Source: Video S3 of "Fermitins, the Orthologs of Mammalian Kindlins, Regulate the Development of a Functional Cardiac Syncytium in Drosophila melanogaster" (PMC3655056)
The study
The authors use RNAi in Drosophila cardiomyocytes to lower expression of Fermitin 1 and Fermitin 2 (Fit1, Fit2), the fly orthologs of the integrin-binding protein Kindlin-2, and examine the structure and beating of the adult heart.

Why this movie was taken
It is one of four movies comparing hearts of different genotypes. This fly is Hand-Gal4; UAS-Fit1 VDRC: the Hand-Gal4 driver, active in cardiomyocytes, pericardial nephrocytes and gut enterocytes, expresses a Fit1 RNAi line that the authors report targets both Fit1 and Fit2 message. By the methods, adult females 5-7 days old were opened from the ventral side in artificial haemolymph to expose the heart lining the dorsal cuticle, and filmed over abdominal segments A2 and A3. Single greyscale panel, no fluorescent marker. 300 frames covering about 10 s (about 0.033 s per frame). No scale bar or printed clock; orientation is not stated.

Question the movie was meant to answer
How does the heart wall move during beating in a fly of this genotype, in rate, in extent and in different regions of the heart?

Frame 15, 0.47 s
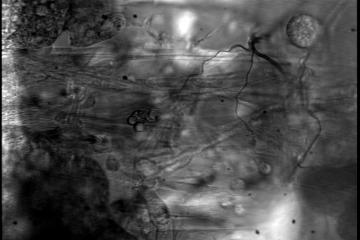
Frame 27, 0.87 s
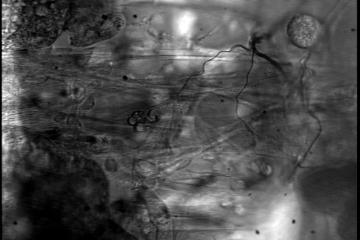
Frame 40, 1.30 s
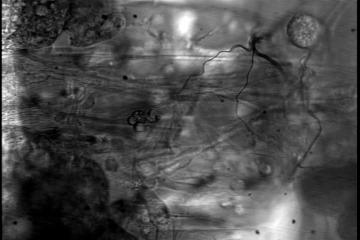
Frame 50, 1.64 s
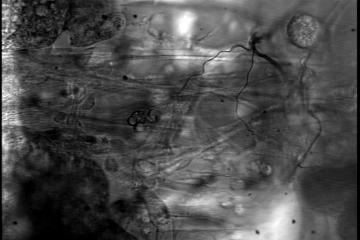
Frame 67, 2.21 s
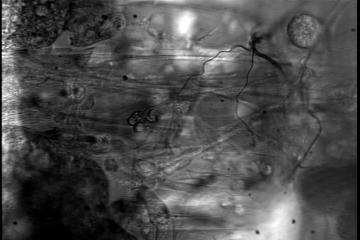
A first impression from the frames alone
Every main-tube beat is paired with an end twitch, in either order; both tube-first beats precede the twitch by about 0.14 s. From the peak times in the notes, all eleven beats have an end twitch within about 0.21 s. In nine the end leads by 0.08 to 0.21 s. In the two that the tube starts (5.31 and 9.39 s), the end had been silent for about 0.56 and 0.9 s, and it then follows by about 0.14 s both times (5.45 and 9.53 s). The notes treat the tube-first beats mainly as evidence of independent pacemakers. They also fit two-way coupling in which whichever region recovers first starts the pair and the other follows if it is excitable. That would be unexpected for an unrelated body-wall muscle. Stretch could do the same, since the beat tugs the end fibres. Two tube-first cases are few.

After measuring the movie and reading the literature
Two separately pulsing heart regions, loosely paired
In one fly heart whose muscle cells lack their normal joining proteins, a patch of fibres at one end pulses at its own drifting rate; 9 of 11 tube beats come just after a patch twitch, but the two beats where the tube went first do not show that the tube can trigger the patch.

What cannot be settled comes first. Whether one region excites the other needs calcium imaging, a cut or a longer film, and none is available. The one available test of tube-to-end triggering, whether the following twitch comes early, came out against it in both events.

Two parts of this heart pulse separately. The tube contracts 11 times in 10 s; fibres at the left edge twitch 17 times. Two image templates separate the fibres' own shortening from the passive tug of each tube beat, and during the tube-first beats the fibres' own signal stays near zero until about 0.13 s after tube onset. The first reader's description is accurate: all 11 tube beats have a partner, nine led by the fibres by 0.07-0.22 s and two led by the tube.

The meaning is weaker. Six of 17 twitches have no paired beat, and random alignment already pairs about 70% of beats; 11 of 11 has a probability of 1-3%. Clustering of tube beats after fibre twitches depends on the window: p is 0.002-0.03 for five frames, 0.03-0.06 for three and 0.35-0.38 for two. Fibre twitches do not cluster after tube beats at any width (p 0.48-1.0).

After the first tube-first beat the twitch fell at frame 161.1, where the fibres' own rhythm predicted 160.1. After the second it came about five frames late. A rescued pause remains possible in that one event. The tube contracts with the same timing gradient in both kinds of beat, slightly earlier at the right in its lower wall, which does not favour entry from the left fibres; a one-frame shear was detected.

A second fly of this genotype (S7) has several patches with separate rhythms, and its right-hand patches mostly do not pair with the left (1 of 3 and 2 of 6). The Fit1-null, Fit2-RNAi heart (S15) pairs 15 of 15 right beats with 14.9 expected, so a paired count means little beside a fast partner. S1, S2 and S4 show one shared rhythm on a coarse check.

The paper already reports lost synchrony between cardiomyocytes that remain myogenic, without event timing or direction. On this movie a quadrant comparison gives R2 0.89 and end against tube 0.28, so a quadrant measure can miss a small region; it also gives only 0.46 for control S1, so I rest nothing on it.

My reading for this one fly is partly uncoupled regions with a possible weak end-to-tube drive (about 50%); independent rhythms that cross by chance are close behind (about 35%). Tissue identity and mechanism are untested.

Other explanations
1. Independent oscillators whose drifting rates cross (about 35%). For: from about frame 180 to 260 both intervals are 20-28 frames, so one lucky phase keeps several pairs together; all 6 late beats stay paired over a band of relative shifts; chance pairing is about 70%; no tight delay. Against: p 0.002-0.03 for broad lag clustering, 0.013-0.032 for full pairing. 
2. Two-way coupling as proposed (about 8%). For: the two tube-first lags agree within 0.15 frame. Against: 0 of 2 following twitches early; no tube-to-end clustering. Not excluded: the late second twitch could be a rescued pause. 
3. Stretch in place of electrical contact: a mechanism within the coupled readings, not separable here. Each region visibly tugs the other; mechanical entrainment of cultured heart cells is known, over minutes. 
4. One ordinary wave that reverses direction (under 5%). The onset gradient is the same for both beat types: lower wall -0.14 to -0.42 frame per 200 pixels in end-first beats, -0.15 and -0.24 in tube-first; a synthetic +1 frame shear shifted every beat by +0.9 to +1.0. A much faster wave would be missed. 
5. Body-wall muscle as the end fibres: identity is unmarked and this overlaps rival 1. 
6. Motion artefact: rejected by the separate templates.

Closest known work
PMC3655056 (opened) is nearest: same movie and genotype, regional loss of synchrony already reported. What is left as new is only event-by-event timing: a fast, slowing end region and a 9 of 11 end-led order in one fly. PMC8623483 (opened in passages): review citing asynchronous propagation of contraction waves in fly hearts modelling myotonic dystrophy; related conduction fault, different cause; primary paper not opened. PMC5797104 (opened in passages): theory of mechanical pacing and partial entrainment of cultured heart cells; not a fly heart. PMC4032615 (abstract opening only): ilk and integrin dosage alter age-related fly arrhythmia; no regional pairing in what was shown. PMC12259345 (abstract opening only): model in which weak coupling exposes cell variability.

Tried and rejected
Frame-difference peaks alone (contraction and relaxation mix; replaced by signed templates). Wave reversal inside the tube: same gradient in both beat types, checked with a sheared positive control. A simple 2:1 block: early alternation fits, but the interval before the second tube-first beat (23.0) is shorter than that before the first (32.5), so there is no fixed escape interval. Phase concentration weak (R 0.57, p 0.025-0.057). In S15, right beats cluster after left ones (9 of 15 in a 2-frame window, p 0.018-0.031; 0.06-0.08 for 3 frames; 0.36-0.43 for 5), so it does not consistently support one-way drive; the 5 left intervals containing a late right beat (8.9, 12.7, 13.1, 11.9, 13.3) are not clearly shorter than the rest (7.2-13.9). The last printed line of a check (recovery times) was miscomputed and is not used; the correct values are in a check.

